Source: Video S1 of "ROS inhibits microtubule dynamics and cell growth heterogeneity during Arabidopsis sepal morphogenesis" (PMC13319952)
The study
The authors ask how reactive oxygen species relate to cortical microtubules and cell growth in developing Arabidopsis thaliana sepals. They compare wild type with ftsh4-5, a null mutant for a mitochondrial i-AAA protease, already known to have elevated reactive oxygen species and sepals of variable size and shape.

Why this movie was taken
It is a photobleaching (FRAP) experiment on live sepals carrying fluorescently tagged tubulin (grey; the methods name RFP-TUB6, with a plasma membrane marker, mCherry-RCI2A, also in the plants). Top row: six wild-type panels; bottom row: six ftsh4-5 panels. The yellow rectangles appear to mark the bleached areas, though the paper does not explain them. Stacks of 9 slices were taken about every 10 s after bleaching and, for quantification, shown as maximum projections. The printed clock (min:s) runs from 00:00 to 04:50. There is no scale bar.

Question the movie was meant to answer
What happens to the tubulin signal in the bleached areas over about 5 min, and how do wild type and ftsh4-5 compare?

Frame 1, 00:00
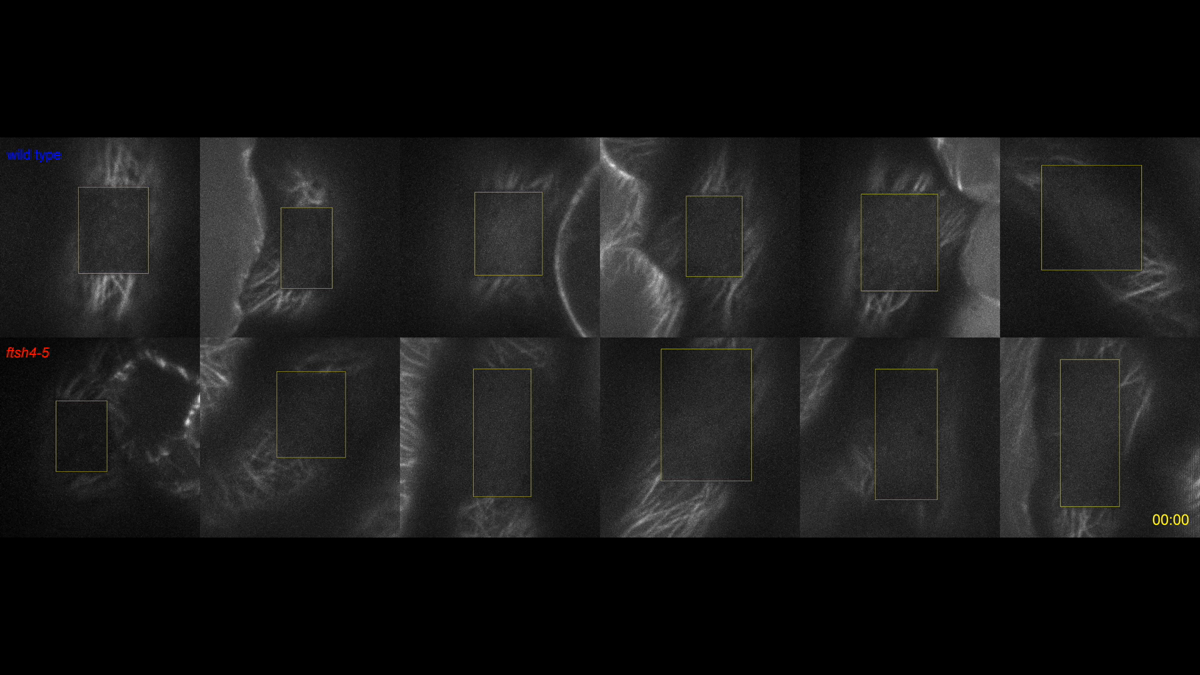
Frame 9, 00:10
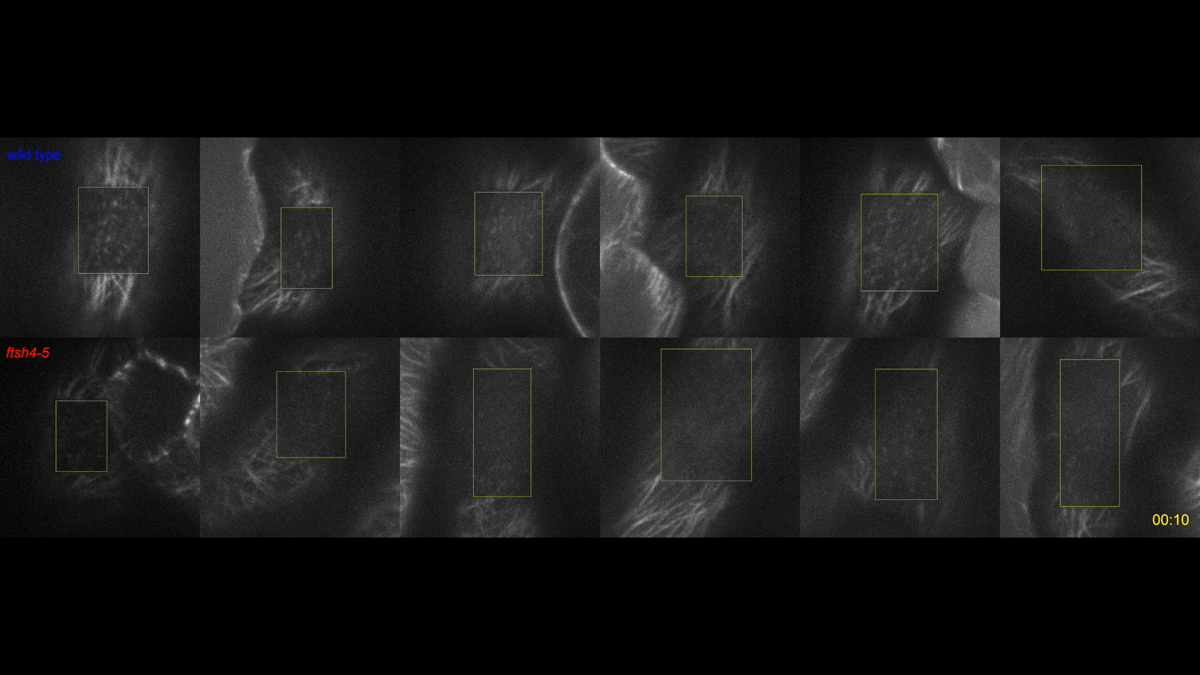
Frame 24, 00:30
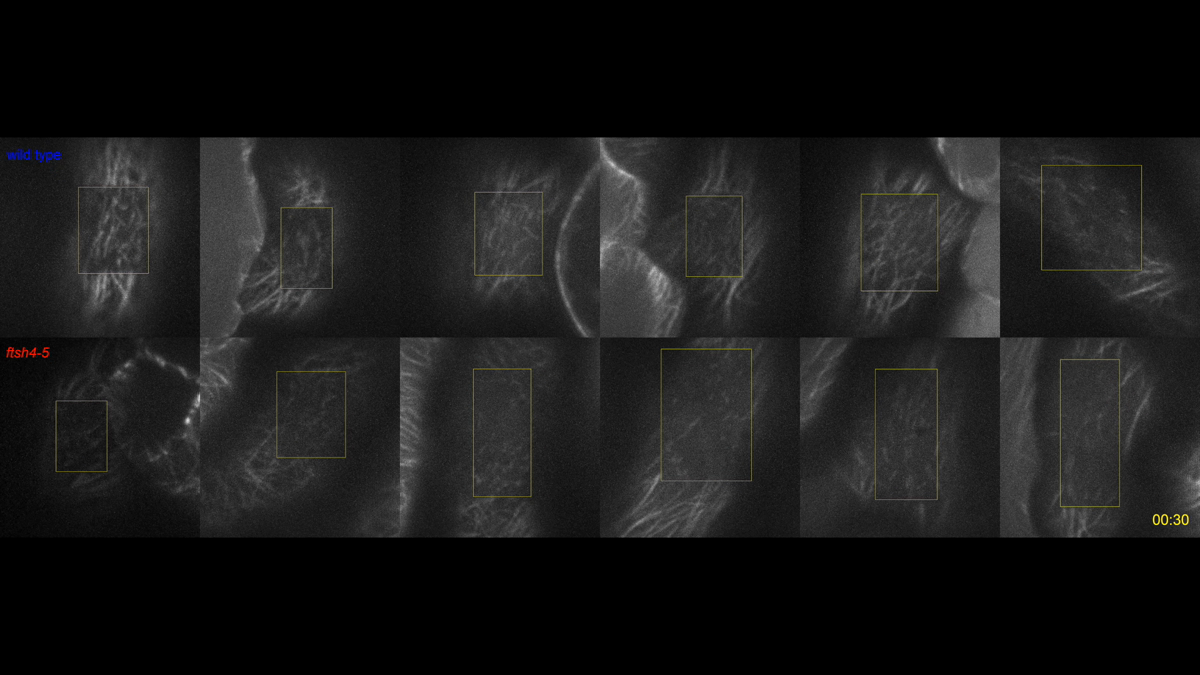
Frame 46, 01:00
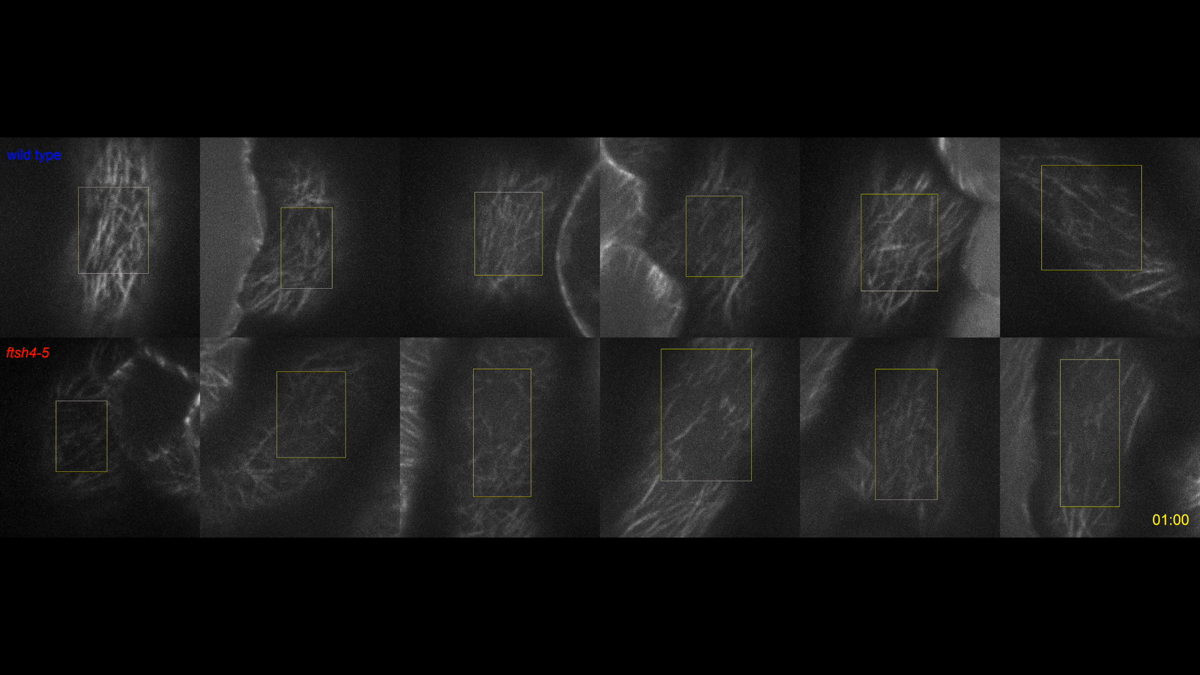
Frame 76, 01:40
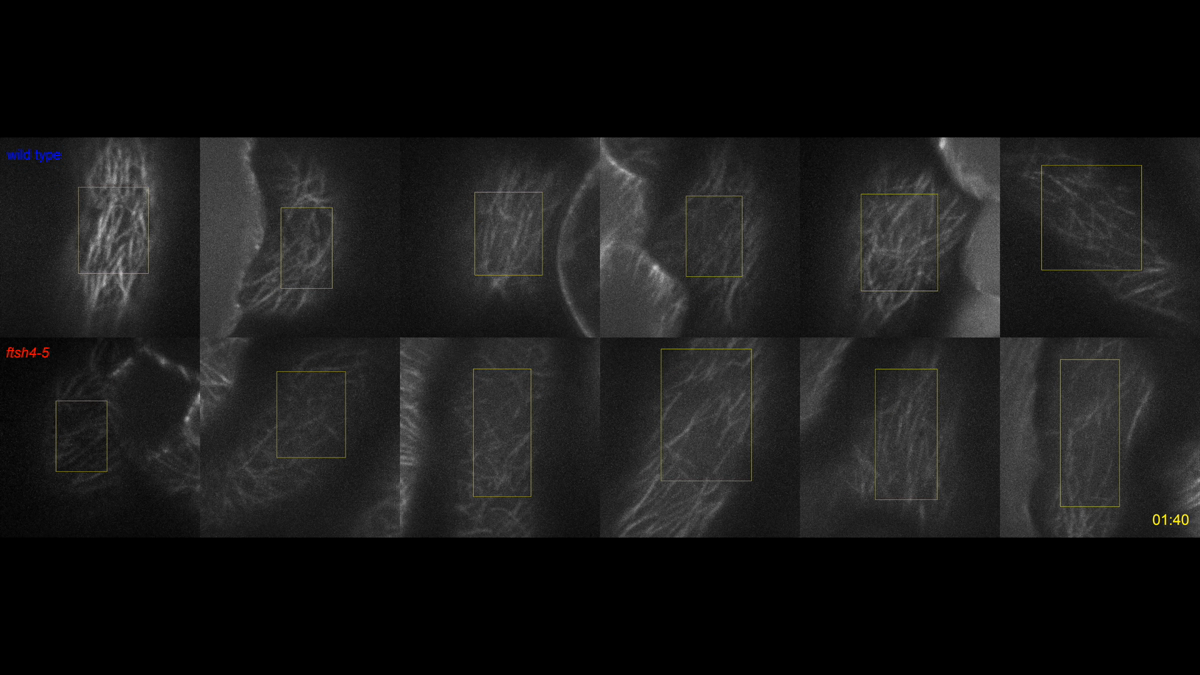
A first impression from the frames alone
The slowest-recovering cells have the largest bleached boxes, and mutant boxes are mostly larger than wild-type ones. Frames: the sixth wild-type cell and the fourth and sixth ftsh4-5 cells start slowly, and their rectangles look like the three largest in the movie. Mutant rectangles are mostly taller than wild-type ones. Established: a larger bleach region bleaches more of the soluble tubulin, usually takes longer to scan and lengthens diffusion paths, so recovery can slow without any change in microtubule stability. Inference: bleach size may explain part of the slow recovery in both genotypes and could bias a comparison toward a mutant delay. Against this, haze returns early in two of these cells, and dispersed recovery suggests local assembly is limiting. Panel zoom may also differ, because there is no scale bar.

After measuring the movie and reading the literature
Bigger bleached boxes accompany slower filament return
In twelve bleached plant cells, distinct microtubules tended to reappear later where a larger patch had been bleached, but total brightness did not follow this trend, the mutant was not slower overall, and the cause was not tested.

The first reader suspected that the slowest cells were simply those with the largest bleached rectangles, and that this might make the mutant look delayed. The test that would settle the cause, small and large boxes in one cell, is not in the data, so what follows is association only.

The named cells do have the three largest boxes (3 of 3), but only two are among the three slowest; wild-type six ranks fifth by half-time. Mutant boxes are not clearly larger (p = 0.48), though four of six are taller than any wild-type box. Across all twelve cells, five of the six smallest boxes regained filament contrast sooner than all six largest; the exception is wild-type one. Rank correlation was 0.85 in equal windows and 0.48-0.77 in other settings. It weakened without noise subtraction (0.48, p = 0.11) and, by one of two measures, without the named cells (0.35).

Is it the box or the cell? Larger boxes sit on larger cells (rho 0.88). I first took the box to be a marker of cell size, but box area kept its correlation after adjusting for cell area (0.71, p = 0.005) and cell area added nothing after box area. That favours a bleach-size effect. Two results pull the other way. Background haze and total signal, which should report returning soluble tubulin, do not slow with box area, and haze was half back within 20 s in all three named cells. And the association falls to 0.46 or 0.11 when final filament contrast is also included, so brightness, focus or bundling may contribute. A long diffusion path is unlikely: no recovery front moved inward, though a synthetic one was detected in all twelve cells. Cell-wide depletion remains possible.

The feared bias does not appear. The authors report similar rates, and Figure S6A shows overlapping curves from bleached-minus-unbleached intensity. The same formula here gave similar curves, no genotype difference (36 v 31 s, p = 0.48) and no dependence on box area (-0.27, p = 0.39). Six cells each could miss a small effect.

The paper gives no box size or bleach duration. That bleach size shapes FRAP curves is already known (PMC4936743). None of the four other movies contains bleaching. This is a methods caution, limited to filament contrast in these twelve cells, not new biology.

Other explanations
1. Measurement effect (about 25%): contrast half-time reflects brightness, focus and bundling. For: plateau contrast correlates with half-time (within-genotype 0.77, p = 0.007) and partials with box area weaken or vanish once it is included; unbleached filament contrast ended at 0.48-0.76 of its start in 10 of 12 cells, so imaging bleach and drift shape the plateau. Against: box area and plateau each predict half-time given the other (plateau values there were approximate). 
2. Cell property such as size, stage or array type, with boxes drawn to fit (about 20%). For: box tracks visible cell area (rho 0.88) and cell area alone gives 0.69. Against: cell area adds nothing after box area. Outlines were hand-drawn and cut by panel edges; array type was not scored. 
3. Longer diffusion paths from the box edge (about 5%). Against: no edge-to-centre front; edge v centre p = 0.016 (leaky filter) and p = 0.08, with edges if anything slower, while a synthetic inward wave was detected in 12 of 12 cells. Mixing within one 10 s frame would hide a front. 
4. Chance or choice among measures (about 10%): some of my measures do not reach significance. 
5. Box size creates or hides a mutant difference in recovery: not supported. Adjusting for log area moves the genotype effect on log half-time from 0.24 to 0.11 +/- 0.17 (contrast) and -0.10 to -0.06 +/- 0.14 (difference curve); six cells per genotype would miss a small effect.

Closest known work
Nearest, opened in passages: PMC4936743. Same: states that the recovery curve depends on form and size of the bleached area and advises varying it. Different: lipids and membrane proteins, controlled disks and fringes, no microtubules. Left as new: only an uncontrolled association in 12 sepal cells, in filament contrast and not in intensity. PMC3182251, opened, search for bleach-size terms found nothing pertinent: bacterial FRAP. PMC5443160, opened: Arabidopsis katanin and microtubule dynamics, no mention of FRAP. Not opened, abstracts only: PMC4479983 and PMC6451077, models for arbitrary bleach shapes; PMC3415426, bleaching during imaging distorts FRAP; PMC5333183, spindle FRAP model. No open paper found testing bleach-box size in plant cortical arrays, but the search reads titles and abstracts only.

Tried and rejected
My own first reading, that box size is only a marker of cell size: cell area adds nothing once box area is included. Mean intensity, haze and ROI difference: no area trend. Inward recovery front: not seen, with a positive control. Automated cell segmentation failed (leaked and wrong row offset), replaced by hand outlines. Reference-corrected contrast in a check discarded for the row offset. Genotype difference: none. Absolute-threshold timing: confounded by brightness (m2 never reaches it).

